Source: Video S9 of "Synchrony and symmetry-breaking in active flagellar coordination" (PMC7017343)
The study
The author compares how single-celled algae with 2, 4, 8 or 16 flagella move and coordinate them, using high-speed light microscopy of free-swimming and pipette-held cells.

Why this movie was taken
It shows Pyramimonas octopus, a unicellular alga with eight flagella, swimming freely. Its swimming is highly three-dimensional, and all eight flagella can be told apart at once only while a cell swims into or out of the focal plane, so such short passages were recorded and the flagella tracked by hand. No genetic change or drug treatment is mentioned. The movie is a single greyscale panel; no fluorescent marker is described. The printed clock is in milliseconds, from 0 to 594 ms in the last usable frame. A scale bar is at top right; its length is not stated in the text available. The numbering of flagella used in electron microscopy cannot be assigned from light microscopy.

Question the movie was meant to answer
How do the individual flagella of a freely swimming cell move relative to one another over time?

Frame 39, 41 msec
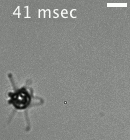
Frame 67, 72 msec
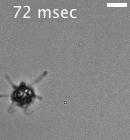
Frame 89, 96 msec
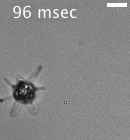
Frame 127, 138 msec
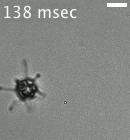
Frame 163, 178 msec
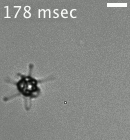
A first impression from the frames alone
The crown may split into an early half and a late half of four adjacent flagella each. Seen, from the notes: one of each opposite pair leads by about 2-4 ms, with the same sense early and late. One neighbour gap is about 9-10 ms, the gap opposite it 3-4 ms, and most others 4-7 ms. Inference: these may be one pattern. If four adjacent flagella all lead their opposite partners by about 3 ms on a 5.5 ms stagger, one boundary gap lengthens to about 8-9 ms and the opposite one shortens to about 2.5 ms, while the rest stay near 5.5 ms. A smooth distortion, such as a tilt turning with the cell, should instead give lags that vary gradually and fall near zero in some pair. The pattern travels through more than half a body turn, so a lab-fixed tilt is unlikely. Two cohorts could reflect basal-body age or a dorsoventral asymmetry of the fibres, neither of which is visible here.

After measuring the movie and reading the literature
Four neighbouring flagella sometimes beat before their opposites
In one swimming eight-flagella alga, the same four neighbouring flagella beat about 3 ms before the four opposite them at the start and end of a half-second film (56 of 57 pair comparisons), but in between the lead is lost or reversed in two of the four pairs, so there is no lasting early half and late half.

Pyramimonas octopus swims with a rotary breaststroke: opposite flagella beat nearly together and the pairs fire in turn around the crown. The first reader suggested that four adjacent flagella run slightly ahead of the four opposite them.

The claim needs persistence and other cells. Persistence came out against it, and other cells could not be tested: the only other P. octopus movies are side views.

I unwrapped the movie into angle-time maps, found 123 beats in the two in-focus windows and assigned 117 to eight continuous flagella. The period is about 22 ms, with two wave cycles around the crown. By beat centre, the same four neighbours lead their opposites in 56 of 57 comparisons; by beat onset, in 52 of 57, with three reversed and two tied. Mean lags are 2.0-4.3 ms by centre. One neighbour gap is about 9 ms and the opposite one about 3 ms. Roll tracking through the defocused middle gives about 194 degrees and 12 beats, making the long gap the same gap in both windows. Recentring does not remove the lags. So the observation holds in the sharp windows, and a viewing tilt fixed to the microscope cannot be the only cause.

Is it a step between two cohorts? Pooled sharp windows favour a step over a smooth distortion, and this split over the 34 others, but only when even harmonics are allowed; without them other subsets win. Eight individual offsets do about as well. In held-out prediction from early to late, step and smooth curve differ by only 0.06 ms; the reverse direction favours the step but is confounded by small roll.

Figure 5c of the source plots eight phases from 300 to 500 ms. Aligning my beats picks one labelling (0.66 ms rms, next 1.68), so it is very likely this cell (inference). There the expected lead appears in only 19 of 35 comparisons: two pairs keep it, one averages zero and one is reversed. The split ranks 13th of 35 and a smooth distortion fits better. My weaker traces of the middle fail in the same two pairs. Defocus could distort both.

The paper calls the gait noisy and shows adjacent synchrony in another cell, but does not state a leading half. In Chlamydomonas, the younger flagellum leads.

Seen: a recurrent, body-carried unevenness of the wave in one cell. Untested: its cause, including basal-body age. Not supported: two lasting cohorts.

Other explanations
1. Smooth one-cycle distortion turning with the cell (helical tilt or uneven load). For: Figure 5c favours it over the step by 16 AICc units; held-out early-to-late error is nearly equal; four lags of one sign are compatible with it (relative values 0.38, 0.92, 0.92, 0.38), so the first reader's refuter was too strict. Against: worse by 24-31 AICc units in the pooled sharp windows. About 30%.

2. Eight individual offsets or fibre-specific pair coupling, no cohorts. For: second-harmonic terms are needed; free offsets fit and predict about as well as the step early-to-late. Against: leaders and followers separate in both sharp windows. About 33%.

3. Drift in a noisy gait that looked alike twice. For: the lead falls to 19 of 35 in Figure 5c; the authors call the gait noisy. Against: the gap order recurs flagellum by flagellum; each sharp window predicts the other better than an even wave. About 20%.

4. Lab-fixed tilt or reference error alone. For: a lab term of 0.6-1.4 ms in pooled fits, up to 3 ms in late-only fits; early lags drift as flagella rotate. Against: lab-only fit is far worse than step with lab terms (centre AICc 76 against 5), and the leaders stay with the body after roll; recentring changes little. About 5% as sole cause; likely a contributor, and defocus may distort the middle window in both my traces and the published ones.

5. Chance adjacency: with random leaders in four pairs, adjacent leaders occur in 8 of 16 arrangements, so adjacency alone is weak (arithmetic).

The remaining 12% is the two-cohort reading.

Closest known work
PMC7017343 (source, opened; nearest): same species and very likely the same cell; near in-phase opposite pairs, directional noisy wave, adjacent-group synchrony in one cell, age-asymmetric basal apparatus. Left as new: the signed lead of four neighbours over their opposites, with the same gap longest, in two sharp windows of one cell.

PMC7616082 (opened in passages): P. octopus runs use synchronous breaststroke of opposed pairs; no lag in the passages read.

PMC9683786 (opened in passages): P. octopus rotary breaststroke and gait switching; no individual phases in the passages read.

PMC11098555 (opened in passages): in Chlamydomonas the younger cis flagellum coordinates the older. Similar idea of an age-related leader; differs in two flagella and a direct test by selective loading.

PMC3973360, PMC4528573, PMC8187229 (abstract openings only): cis/trans lag and slip; Volvox metachronal waves; simulated multi-ciliated swimmers.

The 2016 study of basal coupling (recalled as PMC4889404) is not in the open collection and was not checked.

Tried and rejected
Fixed-threshold detection missed weak late beats (14 events); replaced by local background subtraction (47). Inner-ring demodulation was unstable and not used. Frame duplication: none. Crown-centre error: rejected by recentring. Lab tilt as sole cause: rejected. Other identity matches between windows: all worse. Figure 5c as support for the step: tested with the matched labels and came out against it. Side-view movies as replication: unusable.

